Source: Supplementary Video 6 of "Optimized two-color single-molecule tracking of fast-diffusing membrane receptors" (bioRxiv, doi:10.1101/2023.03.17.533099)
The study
The authors examine how each part of a TIRF microscopy setup (cover glass, immersion oil, medium, cell, dyes) affects signal-to-noise ratio and photobleaching when single receptors labelled with small organic dyes are tracked in two colors in living cells.

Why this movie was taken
It is part of a two-color test on custom cover glasses made of Schott N-PK51 instead of standard D263M glass. Living SK-N-BE(2) cells carry S6-tagged p75 NTR receptors, labelled one dye per receptor with a mix of Atto 488 and Atto 565. Both channels were recorded at once; this single panel is the Atto 565 channel only (561 nm excitation, orange detection), in grayscale. A mask was applied to select the cell area; outside it is black. Red lines are trajectories reconstructed with u-track software; red circles probably mark detected spots (not explained in the caption). The number at top left is the frame count. Integration 40 ms, frame time 56 ms, so about 14 s in all; original pixel size 0.16 µm.

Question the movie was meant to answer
How do single p75 receptors labelled with Atto 565 move on the cell membrane, and can they be followed from frame to frame under these conditions?

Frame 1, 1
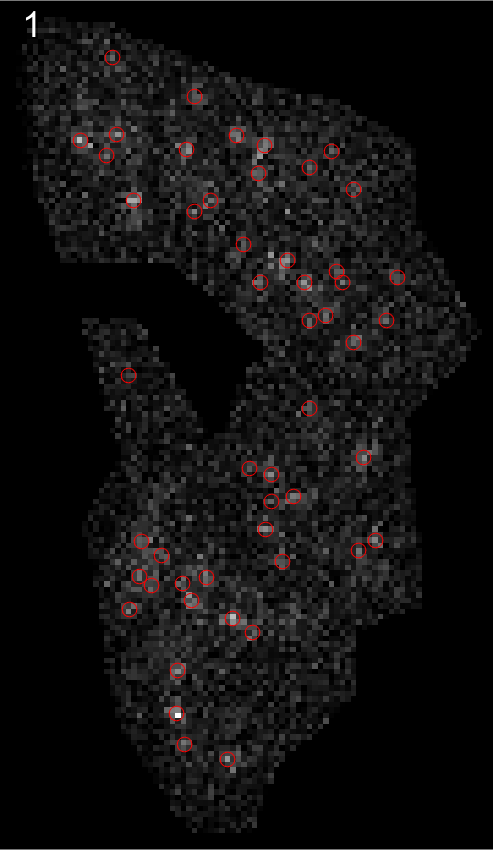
These living neuroblastoma cells carry p75 NTR, a single-pass neurotrophin receptor that floats in the plasma membrane. Its extracellular part binds ligands such as NGF and its precursor, and its intracellular death domain recruits adaptors. Because p75 NTR has no kinase domain, it signals through its partners, so how it moves and whom it meets matter. In other work, such receptors diffuse by Brownian motion, slowed or trapped by the cortical actin meshwork, clusters or endocytic sites.

Each tagged receptor bears one dye on its extracellular S6 tag. TIRF excites only the membrane next to the glass, so this channel reports the Atto 565-labelled receptors there; those carrying Atto 488 are present but unseen. The experiment asks whether single receptors stay visible long enough to be linked into paths before they bleach.

At the start, about fifty circled candidates are dispersed over the adherent membrane as separate points, sparse enough for tracking in most places, though some lie close together. Most are only slightly brighter than the background, so some detections may be noise. The few brightest could be receptors nearer the glass, or several unresolved together. No paths exist yet, so mobile and immobile receptors cannot be distinguished.

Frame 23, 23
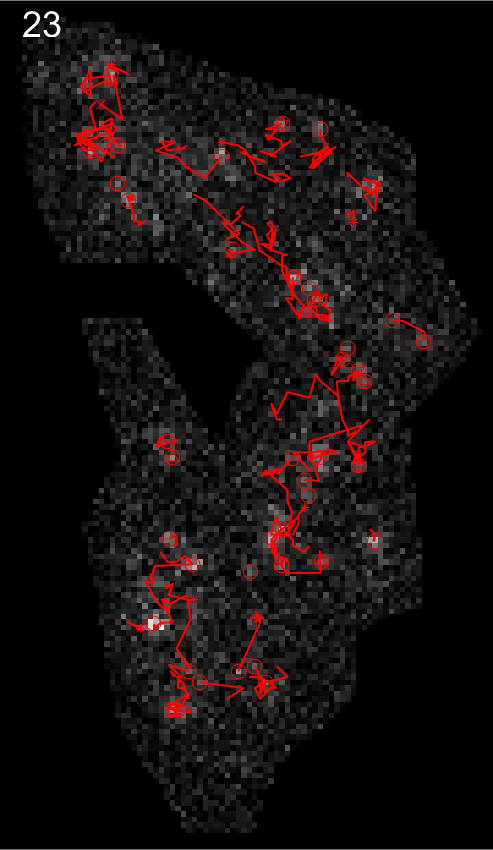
The p75 NTR receptors are mobile on the adherent membrane: within about 1.2 s many wander along irregular, back-and-forth paths, as expected when thermal motion carries a protein through a crowded lipid bilayer. Spots linked over successive frames are probably real receptors, which eases my earlier worry about noise for those.

Mobility looks uneven. In the upper lobe, one compact tangle under about 1 µm across builds up in place, while paths through the central membrane spread over several micrometres. Such a tangle could mean transient confinement by cortical actin or a binding partner, but over so short a time chance alone can produce it. Long straight segments are suspect: jumps over 1 µm exceed typical diffusion in 56 ms and probably bridge missed frames or join different receptors.

Some paths vanish while new spots appear, so receptors are often followed only briefly. Bleaching, movement out of the evanescent field and missed dim spots could each end a path.

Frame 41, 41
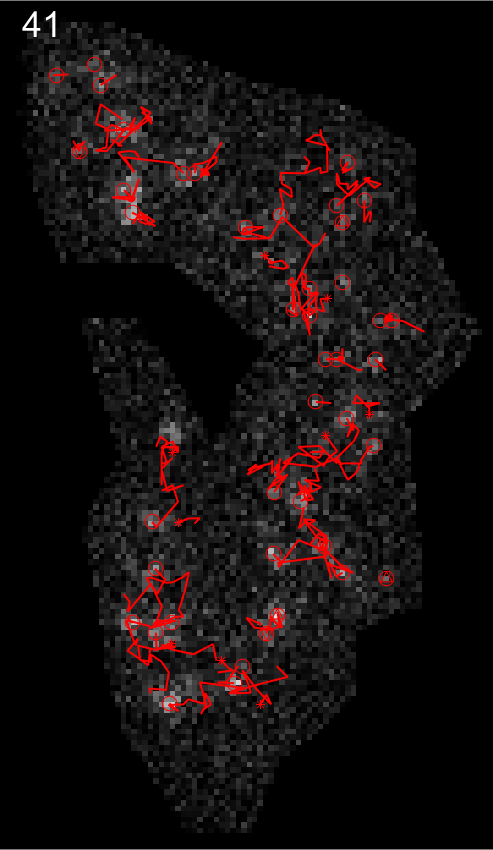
The p75 NTR receptors keep wandering, but over this one second not all of them travel. On the lower side of the upper lobe, a small area little more than a micrometre across stays occupied throughout, at times by two or three detections. A single receptor moving at the rate published for this cell line, about 0.7 µm²/s (PMC11082114), would typically end nearly 2 µm from its start, so something may slow receptors here. Near the lower left edge, another signal lights up about midway and then holds its place within about a camera pixel. The cortex, a partner or an endocytic site could hold it; dye stuck to the glass would look the same.

The compact tangles in the upper lobe and lower central membrane are gone by the end. Each path is drawn for only about its last 1.1 s, so this need not mean that a receptor left or was released.

Elsewhere receptors range further, such as the path running down the left arm for some 2–3 µm, although it may join more than one molecule.

Circled receptors remain about as numerous as before. A hazy, uncircled glow at the top of that arm could be a receptor missed by detection, which would fragment paths.

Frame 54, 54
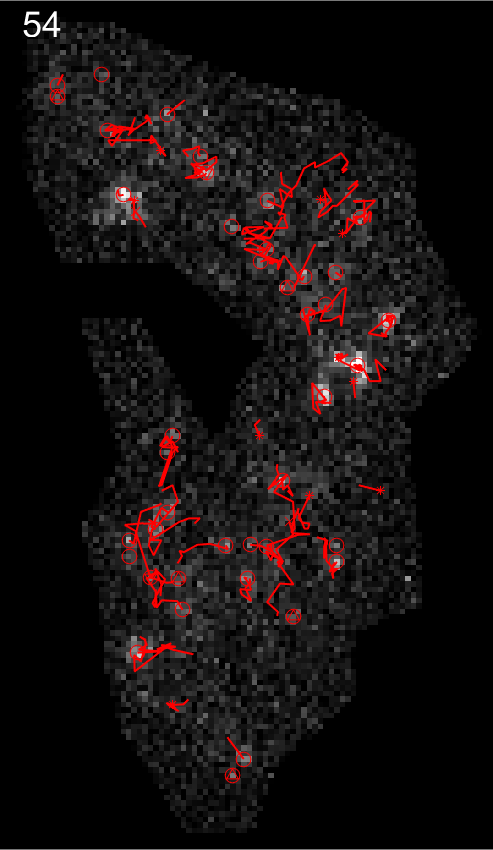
The p75 NTR receptors keep diffusing over these 0.7 s, but the signal becomes locally uneven. On the right bulge, a patch about a micrometre across brightens within about 0.2 s and stays bright to the end, with a second bright spot just below it. Several receptors may have come close together, or the membrane or a receptor-carrying vesicle may have moved nearer the glass; one channel cannot tell these apart or show dimerization. The bright spot in the upper lobe also stays near its place, suggesting slow or confined receptors, though detection sometimes misses it.

A dense zigzag about 1.3 µm across builds at the inner side of the upper right membrane, another possible brief corral, while the tangled paths near the lower end of the cell disappear. The glow atop the left arm is now circled, supporting a real receptor missed earlier; the long straight link beneath it is probably a tracking error. Turnover continues, with no clear loss to bleaching.

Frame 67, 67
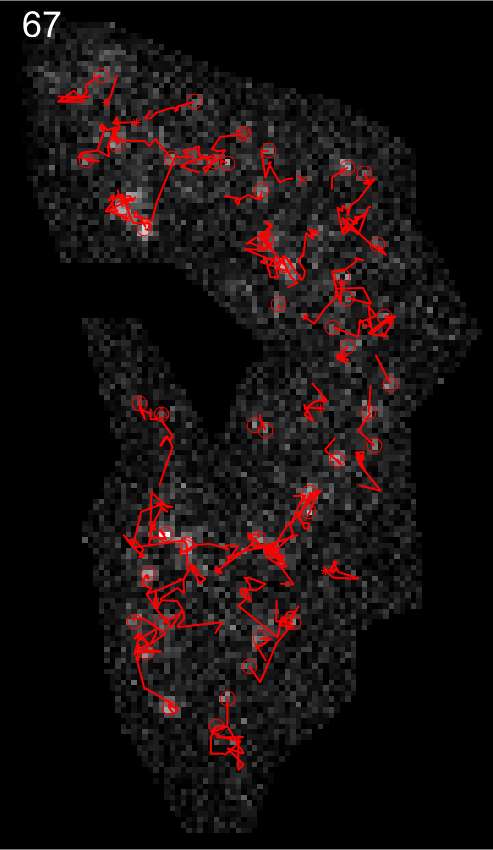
The p75 NTR receptors keep diffusing, and the bright patch on the right bulge proves short-lived: it and its lower neighbour dim sharply within about 0.1 s, although fainter receptors are still detected there. This argues against a lasting cluster. Dispersal after a chance encounter, dye bleaching or blinking, or the membrane or a vesicle moving deeper into the cell could each explain the loss.

In the upper lobe, by contrast, the bright signal persists with some flicker, and its path folds into a tangle about 1.2 µm across. This strengthens the case for slow or locally confined receptors there, though several may share the site. The long straight link joining it to a path above is probably a tracking error.

In the lower central membrane, a compact knot lasts throughout while its path extends up a narrow strip, suggesting local lingering with excursions, or merged tracks. Detections remain numerous, so bleaching still causes no clear depletion.

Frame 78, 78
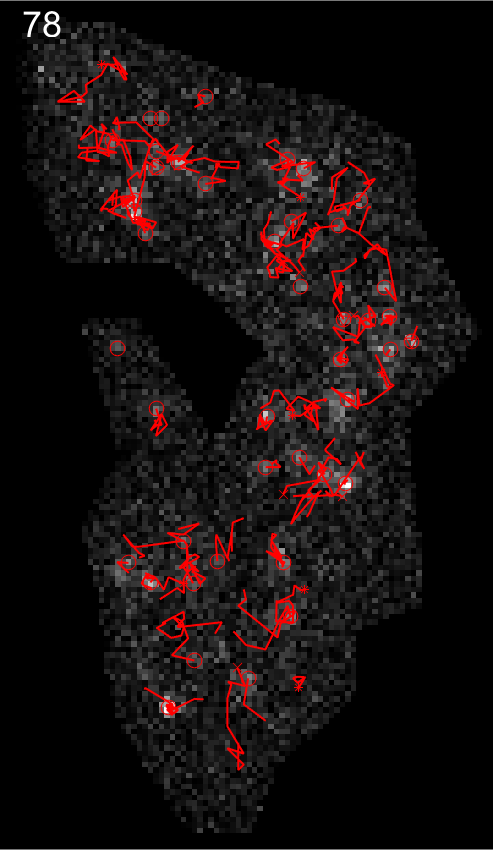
The p75 NTR receptors keep diffusing over this 0.6 s. Beside the notch between the left arm and the central membrane, two neighbouring dim detections, about 0.4 µm apart, give way to one much brighter spot within about 0.2 s, which then fades to a faint, still-tracked signal. Two receptors may have met briefly, but without step-like intensity levels, dye flicker or membrane moving nearer the glass fits equally well. Below the left arm, a patch about a micrometre wide shines for the first 0.3 s and then fades, another short-lived flare with the same possible causes.

In the lower central membrane, the knot and its narrow strip shorten into separate pieces. The oldest parts of each path drop out of the display after about 1.1 s, so this cannot separate lingering with excursions from merged tracks. In the left arm, a receptor stays within about a micrometre while its long downward link vanishes. The upper-lobe tangle persists, and a signal at the lower left edge stays near its place, so slow or confined receptors probably coexist with freer ones.

About forty circles remain, within ordinary fluctuation.

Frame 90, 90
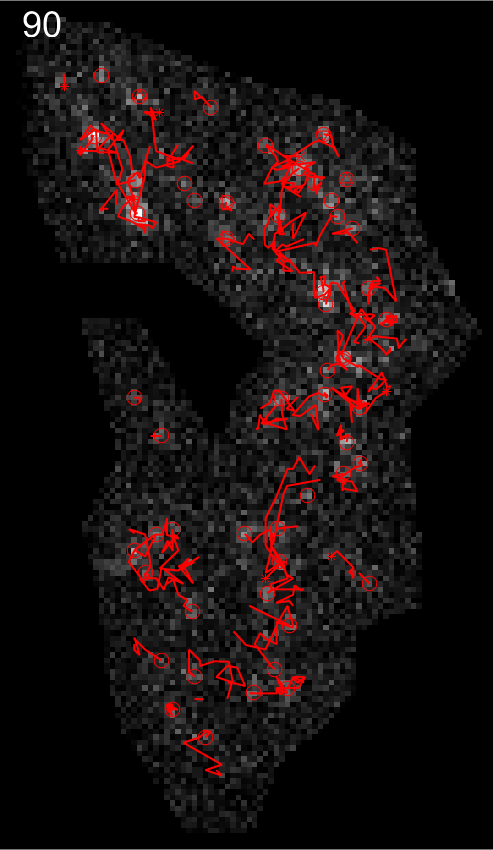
The p75 NTR receptors keep diffusing, and the membrane joining the right bulge to the right central membrane becomes crowded: about seven detections lie there at once, against about five just before. Receptors may be drifting in from both sides, or the membrane there may lie nearer the glass. Across the cell about fifty are detected, so bleaching still shows no clear effect.

In the upper lobe, the bright signal swells from about midway and is compact again at the end, still close to its earlier place. Slow or confined receptors remain likely there, perhaps joined briefly by others. Parallel links of about 2 µm now tie this site to a second bright spot up and to its left, more plausibly identity swaps between receptors than repeated shuttling.

One path leaves the dense zigzag in the upper right membrane. Its receptor then stays within less than a micrometre for about half a second, ending beside a second detection about 0.5 µm away. If this is one molecule, confinement there was leaky. In the left arm, both followed paths end and two new detections appear nearby, possibly the same receptors after broken tracks. The lower-left-edge signal dims but stays local, which supports slow motion or tethering.

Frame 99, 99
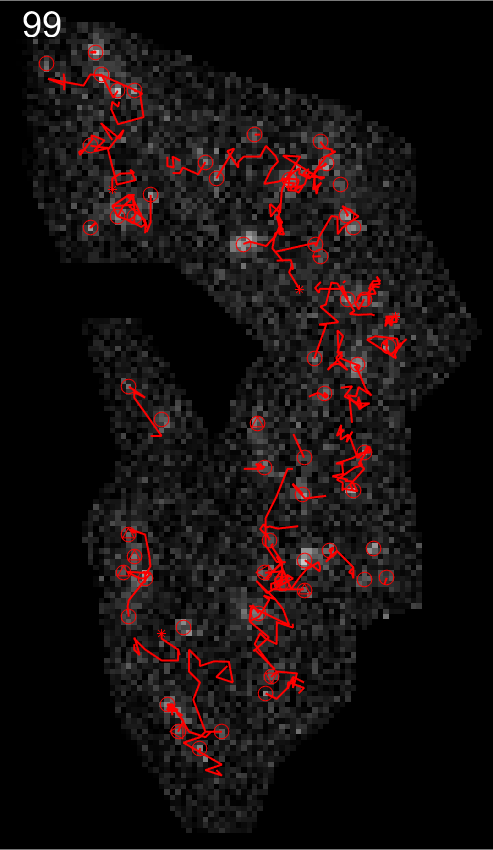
The p75 NTR receptors keep diffusing over this 0.5 s. The bright upper-lobe signal fades to a few dim detections, though a compact path remains around its site. Bleaching, dispersal or movement away from the glass could explain that. Nearer the notch, another bright signal shifts about a micrometre toward the cell's inner edge within roughly 0.2 s, which fits a fast receptor, or several seen together.

The lower left edge shows the opposite behaviour. The signal already there brightens briefly but keeps its place within about a pixel; the path spreading downward beside it probably belongs to a mobile neighbour whose track was joined to it. Farther up the same edge, as the tangle below the left arm ends, a second compact signal settles within about 0.2 s and then stays put. Tethered receptors or dye stuck to the glass would look alike.

Beside the lower central knot, a bright spot appears about midway and lasts to the end. In the upper left arm, both ends of a nearly 2 µm straight link carry detections at once, suggesting two receptors joined by mistake. About sixty detections are present after 5.5 s, so bleaching causes no obvious depletion.

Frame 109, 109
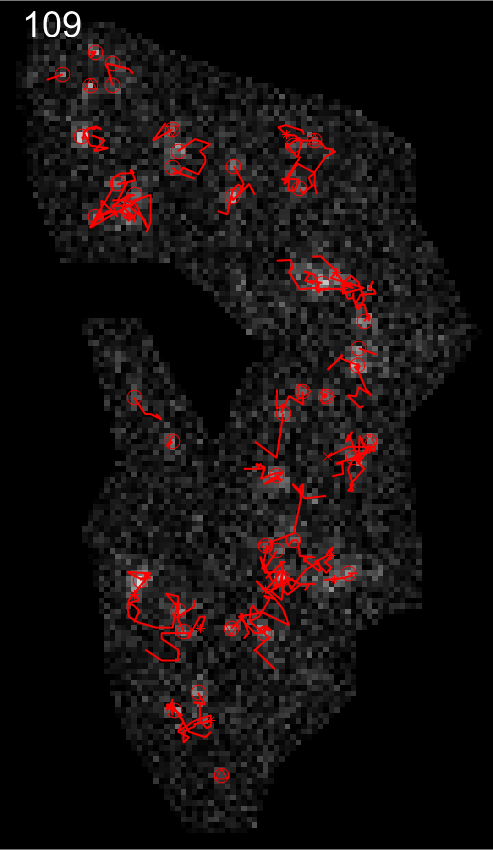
The p75 NTR receptors keep diffusing over this 0.6 s, and the upper-lobe site I described as fading regains bright signal before the end, so that fading was not lasting loss. Its tangle persists, now nearly 2 µm across, which fits loose confinement or several neighbouring receptors better than one anchored molecule. A second bright signal at the lobe's left edge holds its place for about half a second. The link between the two sites drops out of the drawn path as it ages; with each site keeping its own signal, an identity swap remains the likelier reading.

By contrast, the fast bright signal near the notch breaks into dim detections within about 0.2 s and is then lost, perhaps several receptors dispersing or bleaching. In the right central membrane, a patch about a micrometre across brightens within the first 0.3 s and stays bright to the end, from new arrivals or membrane nearing the glass.

The outer tip of the right bulge loses its detections and paths while its inner side keeps bright ones. About forty-five remain overall, so general bleaching is still unproven.

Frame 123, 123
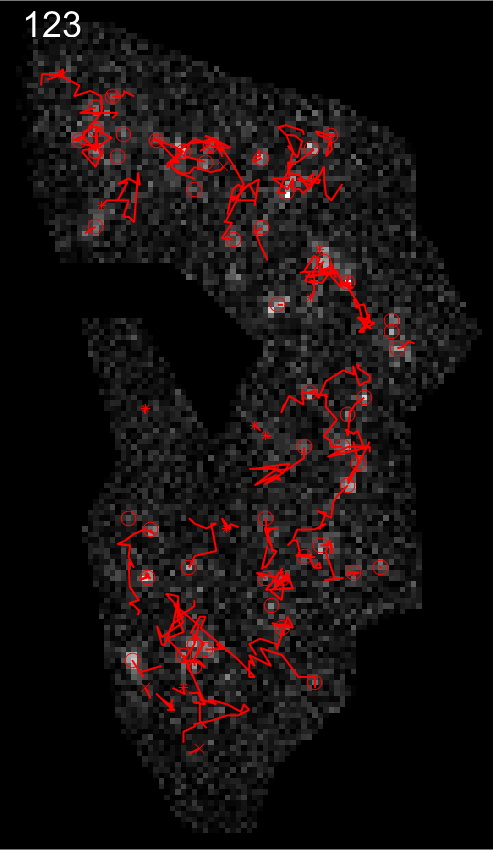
The p75 NTR receptors keep diffusing over this 0.8 s, and the lower left edge offers the clearest contrast in mobility. The bright signal in its upper part resolves within about 0.1 s into two detections roughly 0.6 µm apart. One then stays within about a camera pixel to the end, while its neighbour wanders off by about a micrometre. Farther down the same edge, the earlier still signal flickers but keeps returning to one place. Either could be held by the cortex or an endocytic site, but dye stuck to the glass would look the same. In the right central membrane, one signal within the patch that brightened earlier also stays within about half a micrometre.

In the upper lobe, the wide tangle thins to a sparse path, while the site at the lobe's left edge builds a tangle about 1.2 µm across, so slow motion there is more convincing. The outer right bulge regains detections, brightens late and ends as three close spots, so its loss was local turnover. The left arm brightens briefly, then loses its detections. About fifty detections remain, with no clear bleaching trend.

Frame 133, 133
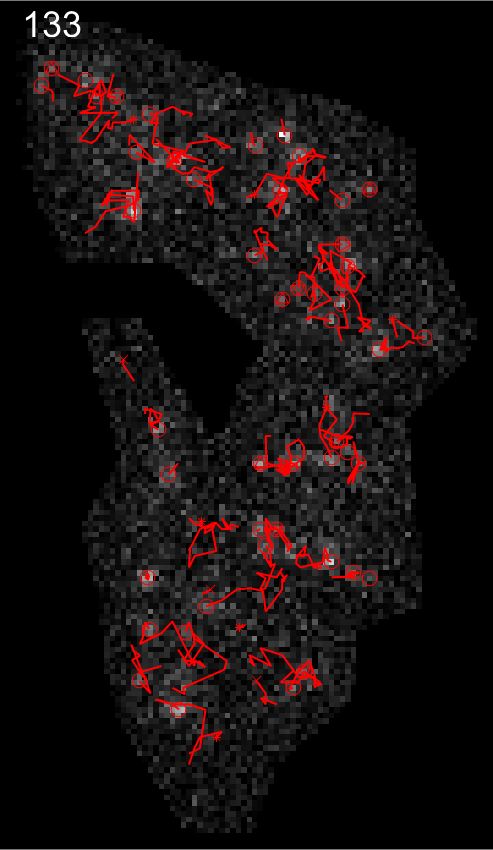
The p75 NTR receptors keep diffusing over this 0.6 s, but the still signal near the lower left edge remains compact and within about a camera pixel throughout. Chance lingering is now less likely there, though a tethered receptor and dye stuck to the glass remain indistinguishable. In the left arm, a signal brightens, dims and partly recovers while staying within less than a micrometre. Its flicker without much travel could reflect dye photophysics or small movements toward and away from the glass.

The tangle at the upper lobe's left edge lasts most of the interval, then is gone, so the slow motion I called more convincing was not permanent; a second tangle and bright signal build below it. On the right bulge, the three close spots give way to one brief bright signal, then two detections over a micrometre apart, more like a passing encounter than a stable cluster.

The long right central path breaks up early, probably because linked tracks ended. More than forty detections remain after about 7 s, without clear depletion.

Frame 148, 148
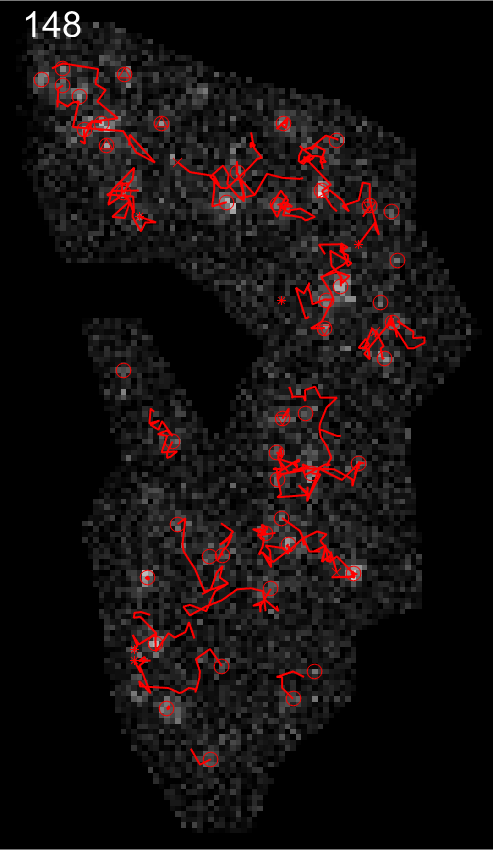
The p75 NTR receptors keep diffusing over this 0.8 s, and the right bulge corrects my last reading. A signal there stays within roughly half a micrometre, brightens at about 0.7 s, then dims, so a slow receptor with flicker, perhaps visited by others, fits better than a passing encounter alone.

At the outer side of the right central membrane, a compact signal keeps its place within about a camera pixel and is brightest from about 0.2 to 0.4 s. This is another immobile candidate, a tethered receptor or stuck dye, rather than a drifting cluster.

In the upper lobe, the bright signal at the lower tangle fades and its path shifts away, which again suggests only temporary confinement. Toward the lobe's tip, a patch about a micrometre across flares for about 0.2 s and fades. Farther right along the lobe, two or more receptors wander within about a micrometre of each other for half a second, sometimes close, but apparently without forming a lasting pair.

Near the lower end, one signal lingers while another moves below it; their joined path separates, so it was probably merged tracks. The still lower-left-edge signal remains fixed, and about forty-five detections show no clear bleaching.

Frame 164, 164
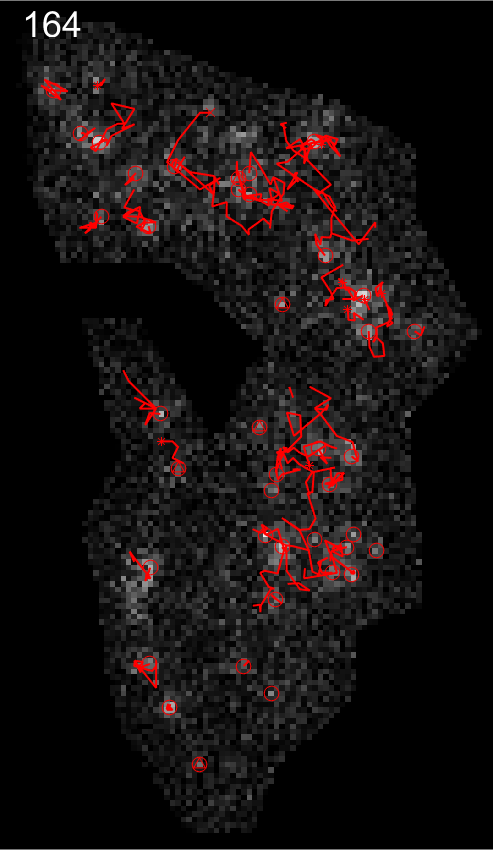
The p75 NTR receptors keep diffusing over this 0.9 s, while the still signal on the left edge remains in its place. Its drawn path changes hands, as tracks of mobile neighbours run into it, and a haze spreads just below it by the end, but the signal itself shifts by no more than about a pixel. The still spot is therefore probably one fixed object visited by others, whether a tethered receptor or dye stuck to the glass. A second compact signal nearer the lower end also holds its place throughout.

The strongest event is in the lower and right central membrane, around where a patch shone earlier. Several dim detections there brighten over about 0.4 s into one very bright spot that peaks at about 0.6 s, then drops sharply within about 0.1 s to several separate detections across more than a micrometre. The area stays brighter than at the start. Receptors may have gathered and dispersed, although dye flicker or membrane settling nearer the glass could contribute.

In the left arm, a joined path gives way to two separate ones, suggesting merged tracks. Roughly forty detections remain, within earlier fluctuations.

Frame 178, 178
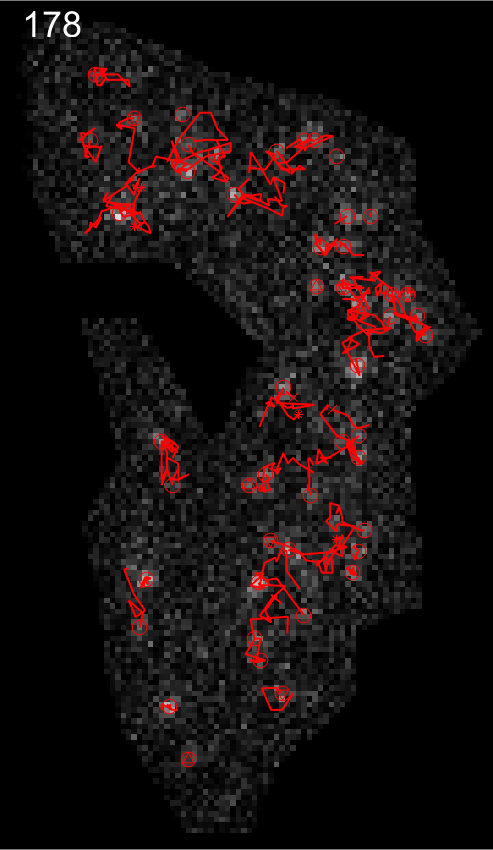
The p75 NTR receptors keep diffusing over this 0.8 s, and the lower left edge is again informative. The haze beside the upper still signal clears within about 0.1 s, leaving one bright compact spot for roughly 0.3 s. It then dims as separate detections appear around it, while the spot itself keeps its place and another detection lies more than a micrometre below. A held receptor or stuck dye joined briefly by mobile receptors would fit, but so would membrane settling nearer the glass. The immobile candidate farther down dims briefly, with two detections flanking it, then returns at the same place, probably a dye blink. Its fixed position still cannot separate tethering from stuck dye.

In the upper right membrane, a patch stays bright for about 0.4 s and fades. In the left arm, parallel links grow between two detections about 1.5 µm apart, more likely two receptors swapping identities than one shuttling, although motion back and forth along so narrow an arm is possible. The long link between the right and lower central membrane drops out with age, so it says nothing more about track identity. About fifty detections remain after 10 s, still without clear bleaching.

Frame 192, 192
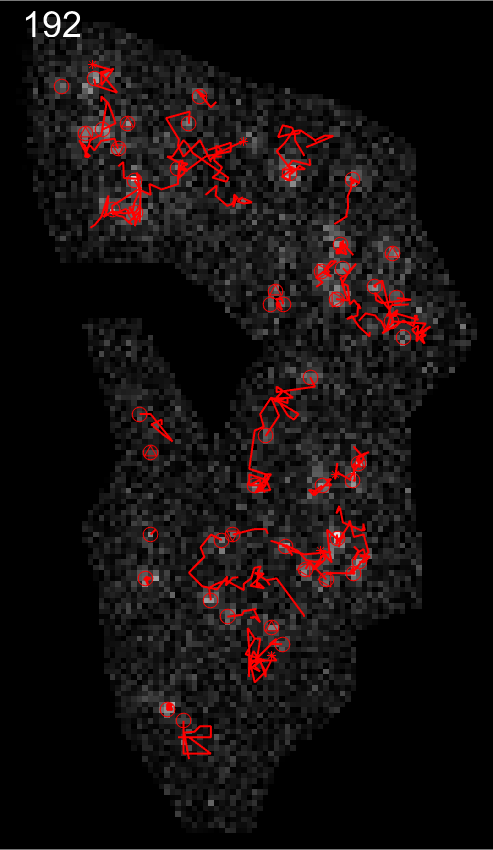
The p75 NTR receptors keep diffusing over this 0.8 s, and the inner side of the right bulge brightens within about 0.3 s. A patch about a micrometre across shines there for roughly half a second, then breaks into separate spots, but the area around it stays brighter than before to the end. No single stable cluster is shown, yet receptors gather or linger here for longer than in a passing flare; membrane settling nearer the glass would also explain it. Just above, a newly bright spot stays within about half a micrometre for half a second, probably a slow receptor.

On the lower left edge, one compact signal stays within about a pixel while its neighbour wanders and is lost, so the two behave independently. The candidate farther down also holds, though tethering and stuck dye remain inseparable.

In the left arm the parallel links drop out, partly through age and partly as tracks end, which neither supports nor excludes the suspected identity swaps. New long links in the central membrane, one looping over several micrometres, probably join different receptors. About fifty detections remain, without clear bleaching.

